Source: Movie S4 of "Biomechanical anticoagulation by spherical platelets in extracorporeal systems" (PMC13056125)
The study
The authors treat platelets with colchicine, a drug that blocks microtubule polymerization, to change them from their normal disc shape to a sphere. They compare disc-shaped and spherical platelets in microfluidic channels, in mechanical tests on platelets and in a dialysis circuit.

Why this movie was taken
It is one of a pair, one for each platelet shape, and shows spherical platelets. Blood, described as coming from healthy human volunteers, is perfused through an H-shaped microfluidic chip. The collagen-coated vertical channel, which models a vascular wound, is viewed with an inverted microscope. Platelets are green-fluorescent; the green marks the platelets and is not described as an activation signal here. There is a single panel. In the matching figure the channel surface is on the right side of the image. The figure uses images 1 s apart, but the movie's frame interval and playback speed are not stated, and the frames shown have no clock or scale bar.

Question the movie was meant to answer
How do spherical platelets move when they are at the channel surface, and do their position, speed and orientation change over time?

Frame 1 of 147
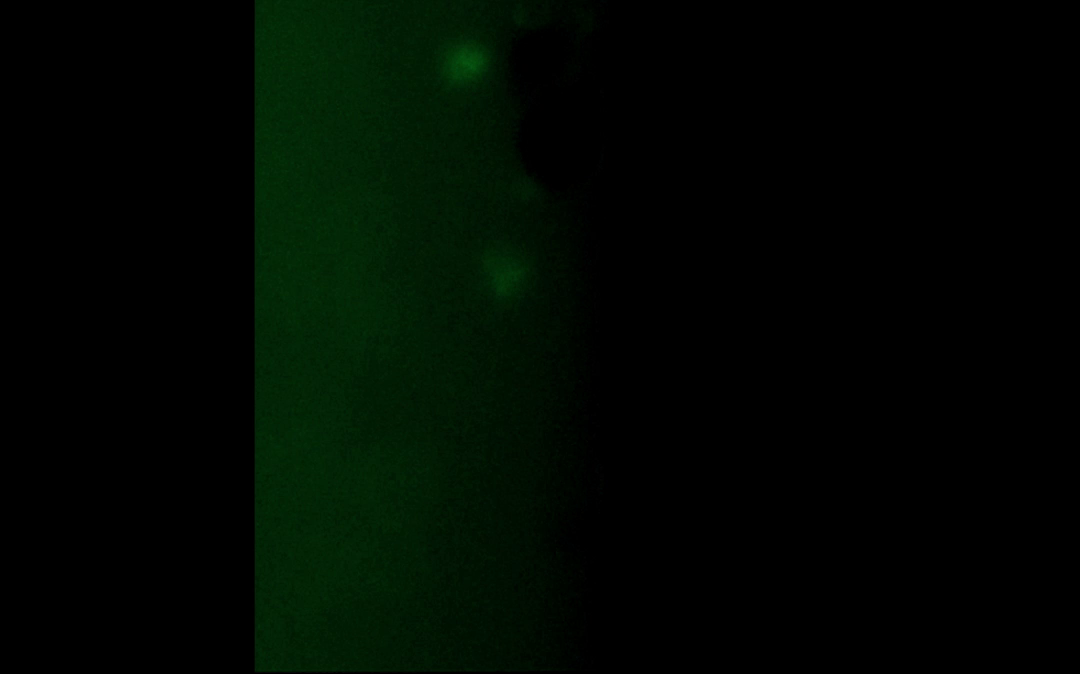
Platelets patrol the vessel wall. In flowing blood, red cells crowd the centre of the stream while platelets migrate toward the edge (margination; simulations in PMC12687593), where they can meet exposed collagen. In other work, von Willebrand factor bound to collagen catches platelet GPIb in short-lived bonds that let the cell creep along (PMC5021522), and collagen receptors and integrins then make adhesion firm. A resting platelet is held as a disc by a ring of microtubules under its membrane, and drugs that disrupt microtubules make it rounder (PMC6678703). Colchicine should have had that effect on these cells. Shape matters because a disc near a wall tumbles and can present an edge or a flat face, whereas a sphere has no preferred orientation and offers only a small contact patch. The movie asks whether such spheres stay at the collagen surface, slide, roll or drift away.

At the start, two clear labelled platelets lie in the near-wall zone, the downward one apparently closer to the surface and dimmer, perhaps because it sits farther out of focus. A much fainter third signal touches the downstream end of the unlabelled, sharply bounded patch and may be another wall-bound platelet. Both clear cells look roughly round but too blurred to confirm sphericity or show rotation. The patchy haze over the lumen is probably out-of-focus label. The patch itself could be a wall irregularity or another object. One frame cannot show whether any platelet is bound or moving.

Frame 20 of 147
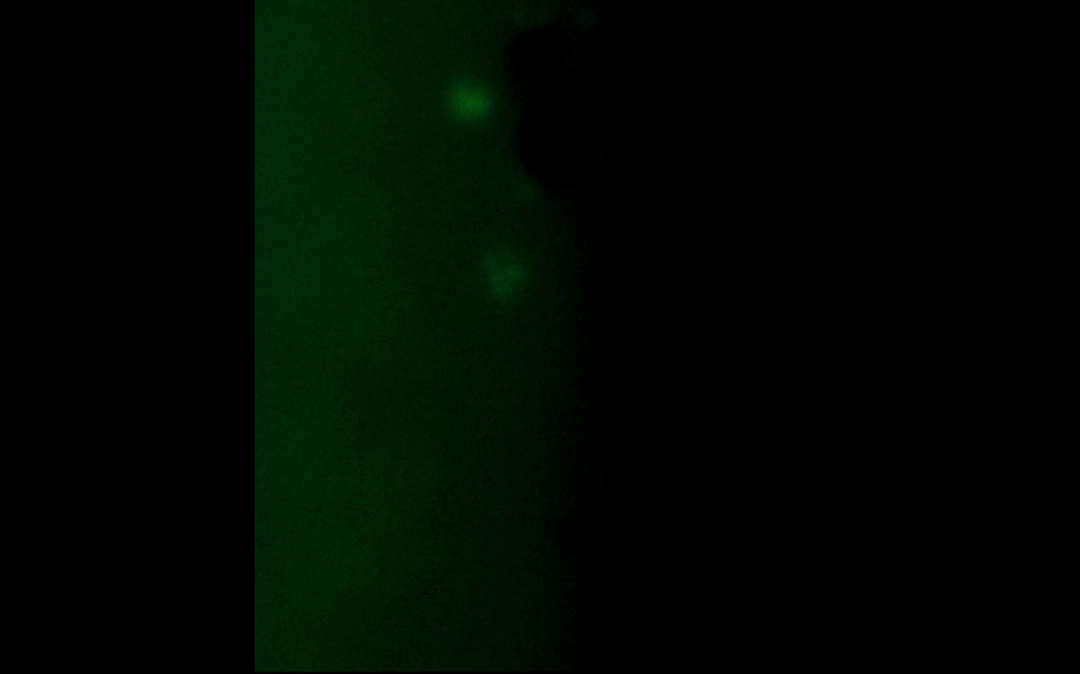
The two platelets are now behaving differently at the surface: the upper one rolls along the wall toward the lower one, covering roughly its own width, while the lower one holds its place. A platelet that stays put beside a moving neighbour is probably anchored, perhaps by collagen receptors and integrins, though the movie does not label these bonds.

The upper platelet stays about the same distance from the wall and advances unevenly: most of its travel comes in a few steps of up to a third of its width, and then it barely moves. That would fit transient GPIb–von Willebrand factor tethers breaking and re-forming under shear, as platelets do on this ligand in other work (PMC5021522), although uneven near-wall flow could contribute. Its bright streak turns as it travels, from oblique through upright to crosswise, roughly a third of a turn in one direction, and stops turning when the cell stops advancing. A sphere rolling without slip would turn by nearly that much over this distance, so rolling of an unevenly labelled cell fits well. The turn carries the wall-facing side upstream and then toward the lumen, as near-wall shear should. The lower platelet shows no clear turning. Without a frame interval, neither speed nor bond lifetime can be calculated.

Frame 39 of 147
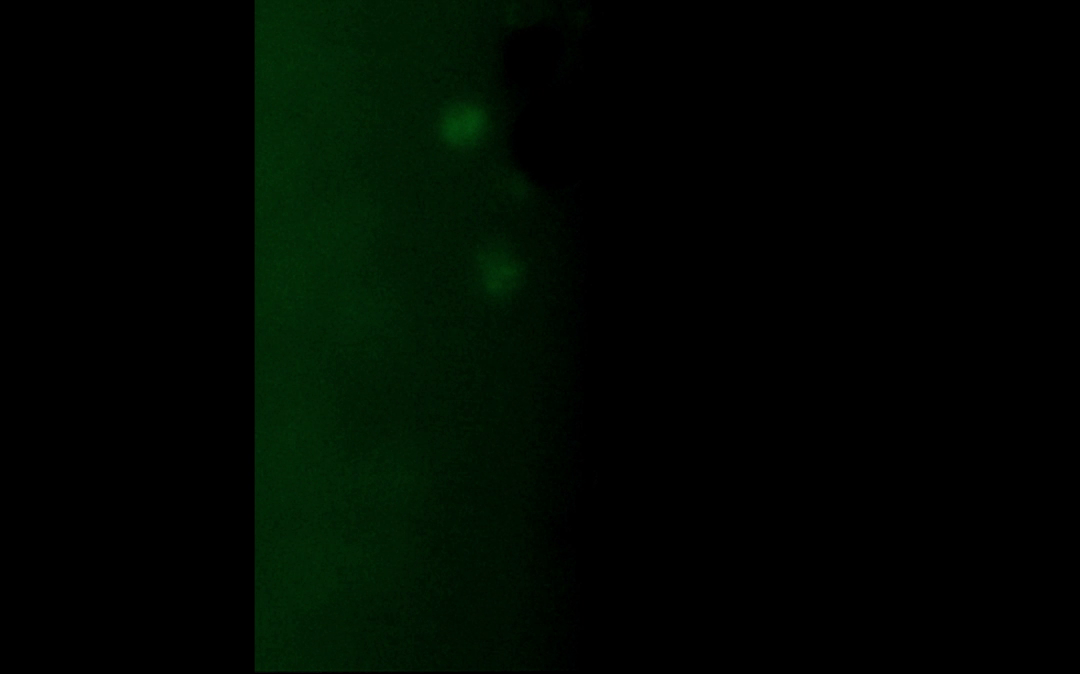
The upper platelet alternates between lingering and slipping along the collagen wall. It barely advances at first, then moves about half its apparent width toward the lower platelet and slows again, keeping roughly the same distance from the surface. This second stop-and-go step fits tethers that hold, release under drag and re-form better than it fits steady near-wall flow, though the bonds themselves are not visible.

Its turning is clearer now. The bright core lies crosswise during the pause, becomes lopsided as the cell moves off, then tilts one way and finally the other with little further advance. The platelet is probably rolling or pivoting on a small contact. A perfect, evenly labelled sphere would not show this, so some residual asymmetry or uneven label is likely; defocus could contribute.

The lower platelet keeps its uneven internal pattern and moves only with the wall feature as the whole field drifts, which strengthens the case for firm anchorage.

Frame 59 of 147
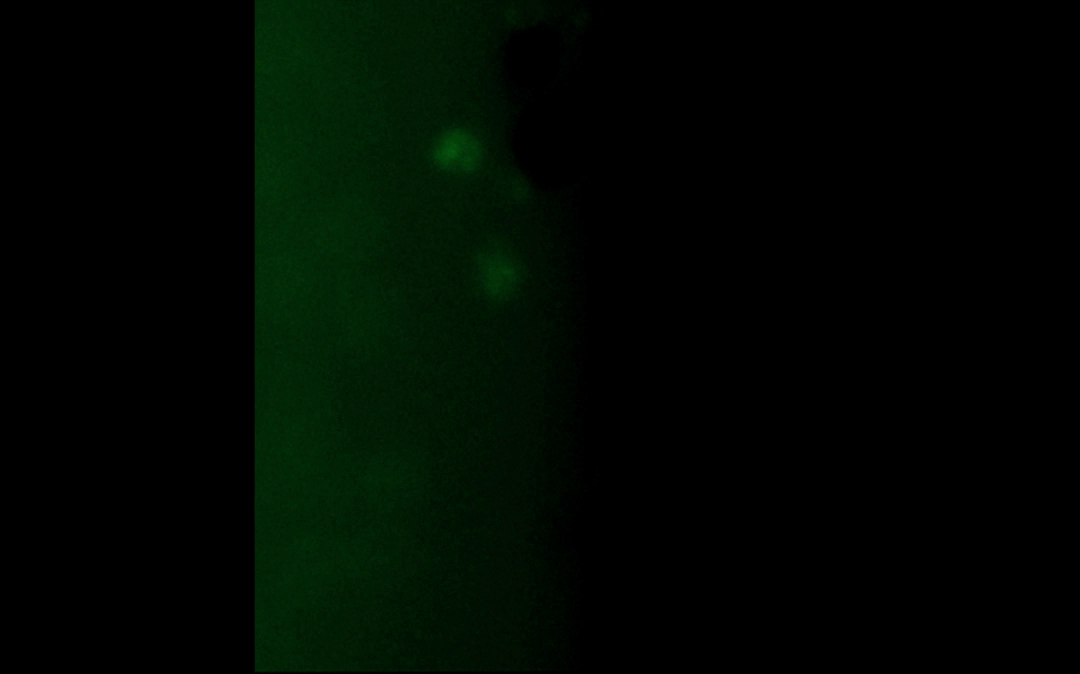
The upper platelet pivots almost in place, then slips downstream and is caught again. Over the first half of the interval it hardly advances while its bright core swings from crosswise to nearly upright. It then moves a little under half its width toward the lower platelet in two quick steps, arriving with its brightest part on the lumen side, where it shows little further turning. Because it turns by roughly a third of a turn while travelling about half its width, more than rolling without slip would give, it is probably pivoting on a small, tethered contact rather than rolling freely. The direction, from the upstream side toward the lumen, is the one near-wall shear should drive. The last pause looks long only because one image is repeated; two distinct images show the cell nearly still.

Its outline stays nearly round as the internal pattern turns. A disc seen from changing angles should narrow when edge-on, so this favours a near-sphere with uneven label or contents over the residual shape asymmetry I suggested earlier, within the limits of blur. It also ends slightly farther from the wall, which suggests a loose attachment.

The lower platelet keeps its position and pattern, as expected if anchored.

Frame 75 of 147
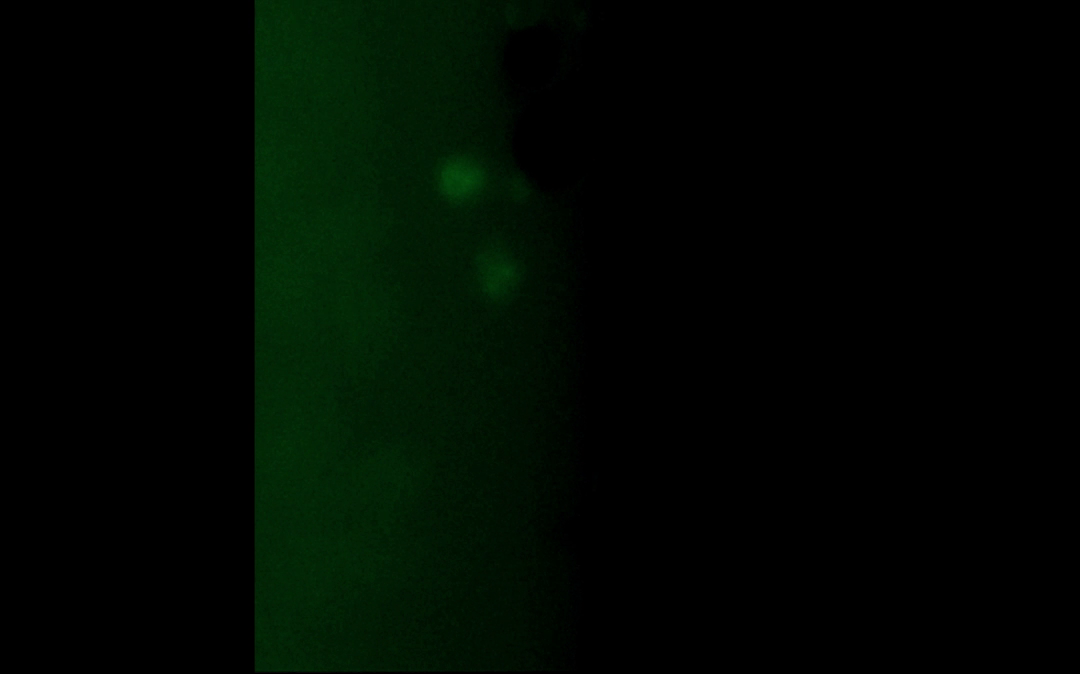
The upper platelet is still slipping and being caught along the collagen, but this time it also creeps. It makes one quick step, then advances slowly and picks up later, covering about two-thirds of its width in total. Tethers that break and re-form one after another under drag would give this uneven advance, although none are visible. By the end it lies slightly nearer the wall again, so its earlier outward shift did not lead to detachment.

The platelet turns as it travels. Its signal becomes heart-shaped, tapers downstream, then lies crosswise with the taper toward the wall. Read in order, the pattern turns from the lumen side through downstream toward the wall, probably more than a quarter turn and continuing in the same sense as before. A sphere rolling without slip would turn by roughly a quarter turn over this distance, so the cell is rolling with at least that much spin; the last change is too abrupt to measure well. The outline also lengthens mildly along the flow, weakening my claim that it stays round; slight asymmetry remains possible, with blur contributing.

The lower platelet holds its place and pattern, still consistent with anchorage, and the two remain apart.

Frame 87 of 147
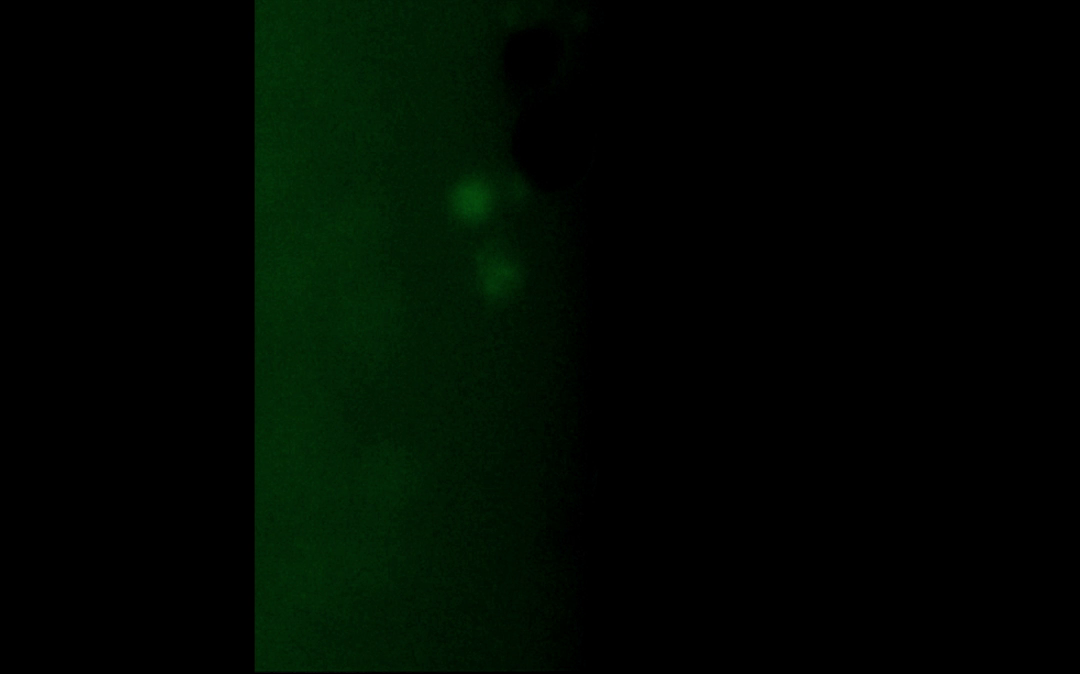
The upper platelet again turns while held, then slips downstream. For most of the interval it hardly advances, while its brightest region swings from the wall-facing upstream side, past the upstream pole, to the lumen side, about a third of a turn or more. That is the direction near-wall shear should spin a cell, because blood moves faster on its lumen side. The same views, in the same order, appeared when it last pivoted (frames 39–52), so it has probably completed one whole turn in between while travelling only about one and a quarter widths. A sphere rolling without slip would have needed about three widths. The cell is therefore spinning faster than it advances, which fits pivoting on a small, possibly tethered contact that holds it back. A focus change cannot easily explain this, because the neighbour's pattern stays the same.

Near the end it slips about a third of its width downstream, as expected if a tether gave way, though no bond is visible. It has also moved about a quarter of its width nearer the wall, close to the faint, stationary signal below the unlabelled patch, and its signal becomes rounder and more even, consistent with a near-sphere.

The lower platelet keeps its place and pattern. The gap between them narrows, but they have not visibly joined.

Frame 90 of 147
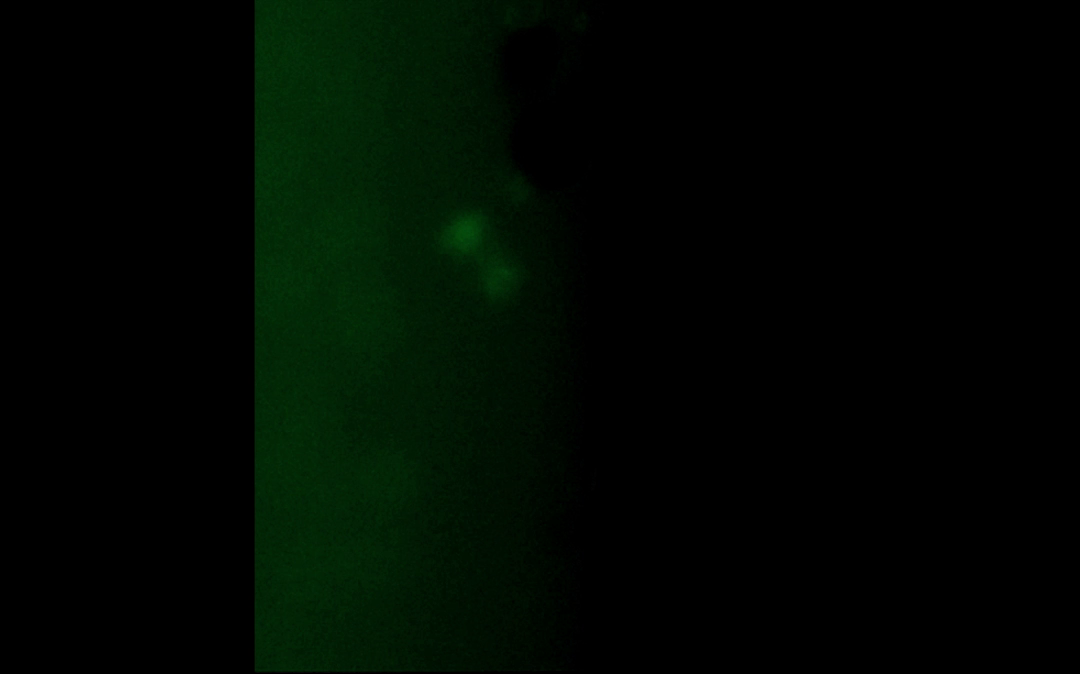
The upper platelet comes loose and makes the largest single step of those I have described, bringing it up beside its neighbour. Between one recorded image and the next it slips about four-fifths of its width downstream and slightly toward the lumen. An abrupt release under drag would fit failure of a tether. The stillness just before the step is a single image repeated, so it is not evidence of a pause, and the step's true speed remains unknown.

The slight outward shift could mean that it is starting to ride around the lower platelet, or simply that its hold on the wall is looser. Its signal changes from nearly round to tilted, tapering on the lumen side, so it probably turned as it moved; mild deformation or defocus could also do this.

The lower platelet barely moves and keeps its pattern, including its upstream lobe, even as the other cell's glow overlaps it, so it is still held firmly. The blurred edges now nearly meet, which cannot establish contact or platelet–platelet adhesion.

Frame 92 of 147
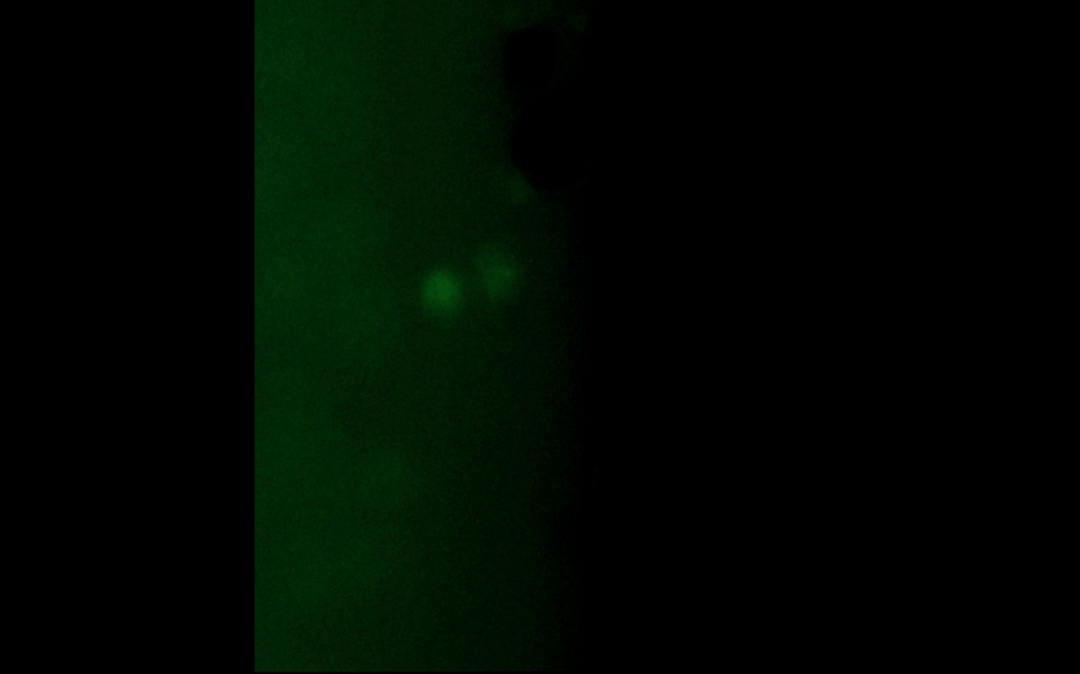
The upper platelet swings around its anchored neighbour instead of stopping against it, supporting the detour I suggested last time. Between one recorded image and the next it jumps a little over its own width downstream and about half a width toward the lumen, ending just past the lower platelet on its lumen side. This exceeds the previous step, as expected if its hold failed and it entered faster flow farther from the wall. The neighbour probably deflected it as an obstacle, but a bump from an unlabelled red cell could also have lifted it.

Its tilted, tapering signal becomes nearly round, so it probably turned or relaxed, although defocus could contribute.

The lower platelet stays behind with its position and pattern unchanged: the passing cell neither dislodged it nor visibly turned it, which is strong evidence that it is anchored. A darker gap now separates the cells, so they show no visible lasting bond, although a thin tether would not be resolved. The upper platelet's wall attachment is now doubtful.

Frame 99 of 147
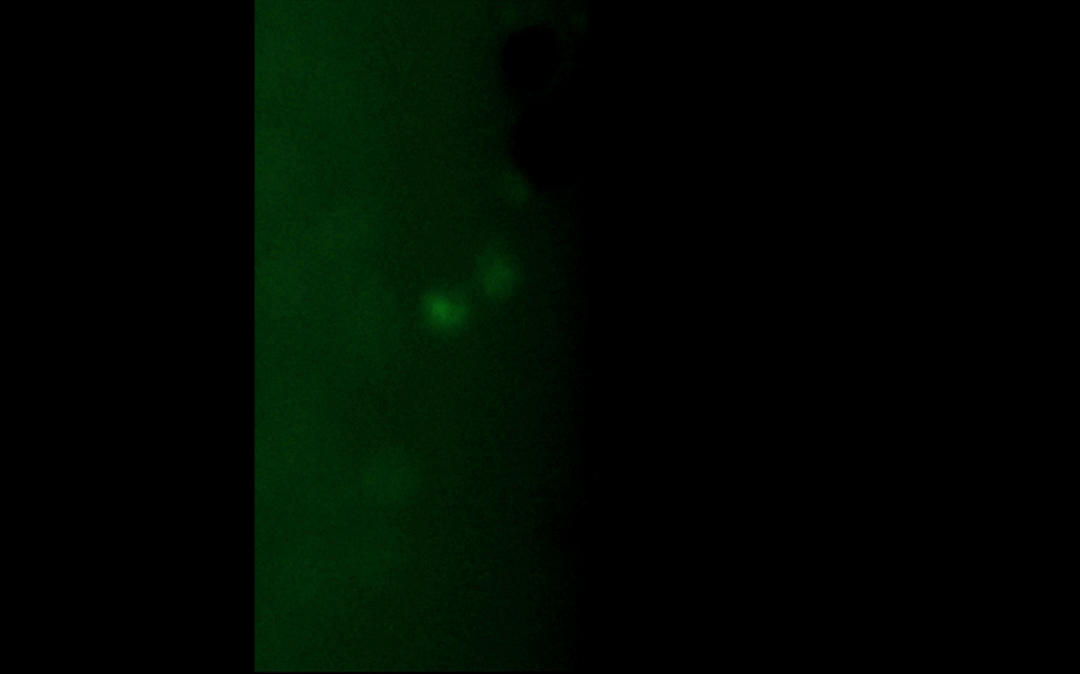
The upper platelet has not been swept away after clearing its neighbour. It slows sharply, moving a little under half its width downstream in unequal steps, the last of them very small, and hardly changing its distance from the wall. A free platelet this far out should travel faster than it did at the surface, so something probably still restrains it: a stretched membrane tether, a link to the neighbour, or contact with a channel surface outside the focal plane. A dark gap could hide a thin tether. Some of the apparent stillness is repeated images, but the slowing holds across four distinct ones.

Its nearly round signal becomes lopsided and notched, with the bright core toward the lumen and a dimmer lobe toward the wall. Turning of an unevenly labelled cell fits best, and the small shifts from view to view run in the same sense as before; deformation under drag or refocusing could contribute.

The lower platelet stays anchored, with its position and pattern essentially unchanged.

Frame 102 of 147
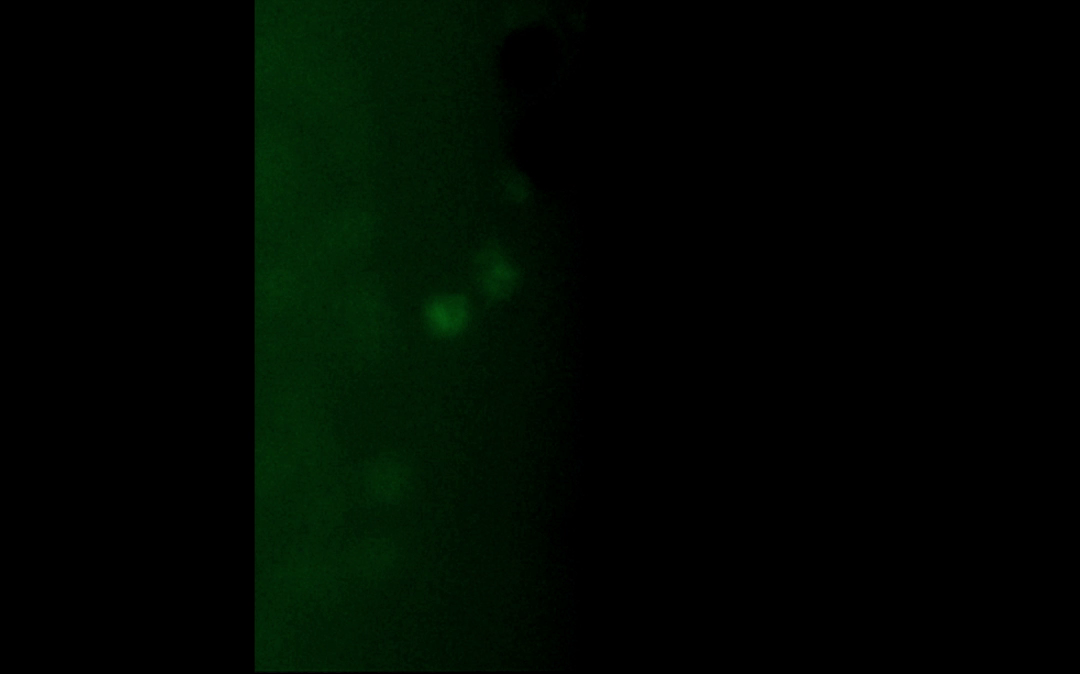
The travelling platelet remains restrained beyond its neighbour: it creeps downstream by only about an eighth of its width, with no clear change in distance from the wall. This supports the idea that something still holds it against drag, and the separation between the two cells is almost unchanged, so a link to the neighbour remains possible but unseen.

Its signal changes more than its position. Two lobes split by an upstream notch become distinct, then the notch largely fills and the cell looks rounder and more even. Small turning of an unevenly labelled near-sphere, in the same sense as before, would explain this; a surface dent relaxing or a small focus shift would too.

Dim, blurred signals farther downstream in the lumen also hold their places. They were present earlier as broader, fainter blurs at the same spots, so they are probably platelets already attached to the channel floor or roof, now coming closer to focus. That makes such a contact more plausible for the traveller. The anchored neighbour stays put, and its pattern begins to look sharper, as the same gradual focus change would produce.

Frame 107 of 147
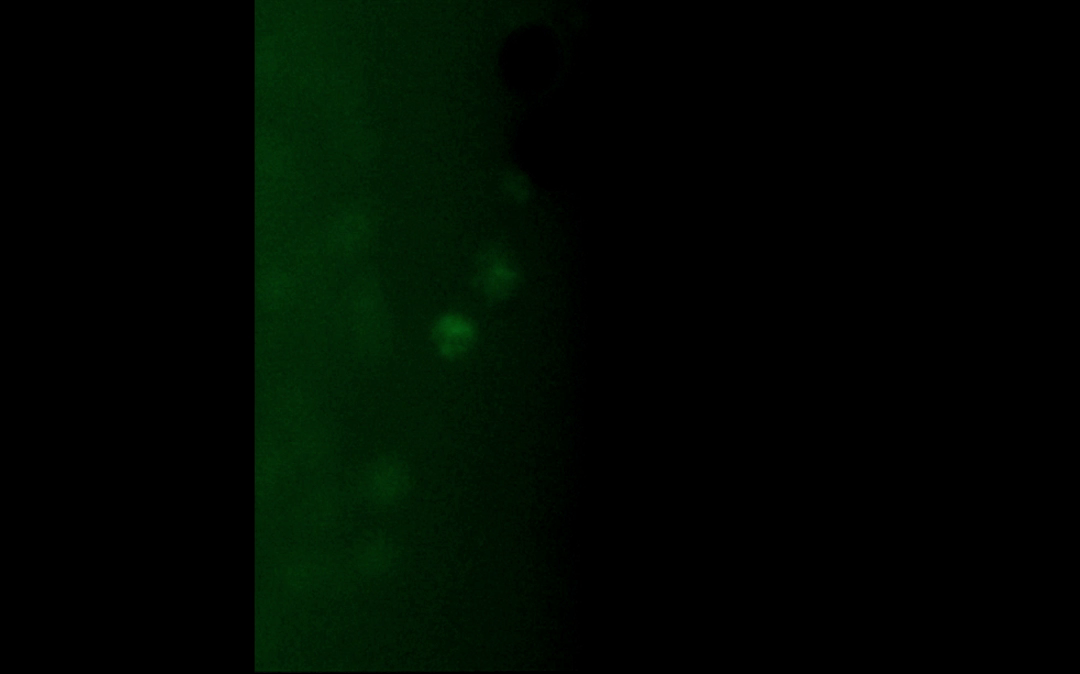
The travelling platelet starts moving again and curves back toward the collagen wall behind its neighbour, so its detour has not ended in escape. Over a few distinct images it creeps just under half its width downstream and about an eighth of its width wallward. The anchored platelet barely moves. A link between them would make the traveller swing into line downstream, as it begins to do, but their separation grows slightly, so the link would have to stretch or slide. Flow closing in behind the obstacle, or pushes from unlabelled red cells, could produce the same path.

The cell also turns as it moves. Its bright core appears on the wall side, then upstream, while a dim lobe shifts from the lumen side toward the downstream pole. Both shifts match the spin expected from near-wall shear, although the earlier change in pattern is too abrupt to trace. The outline stays roughly round, favouring an unevenly labelled near-sphere, with blur or mild deformation contributing. Renewed wall attachment is not established.

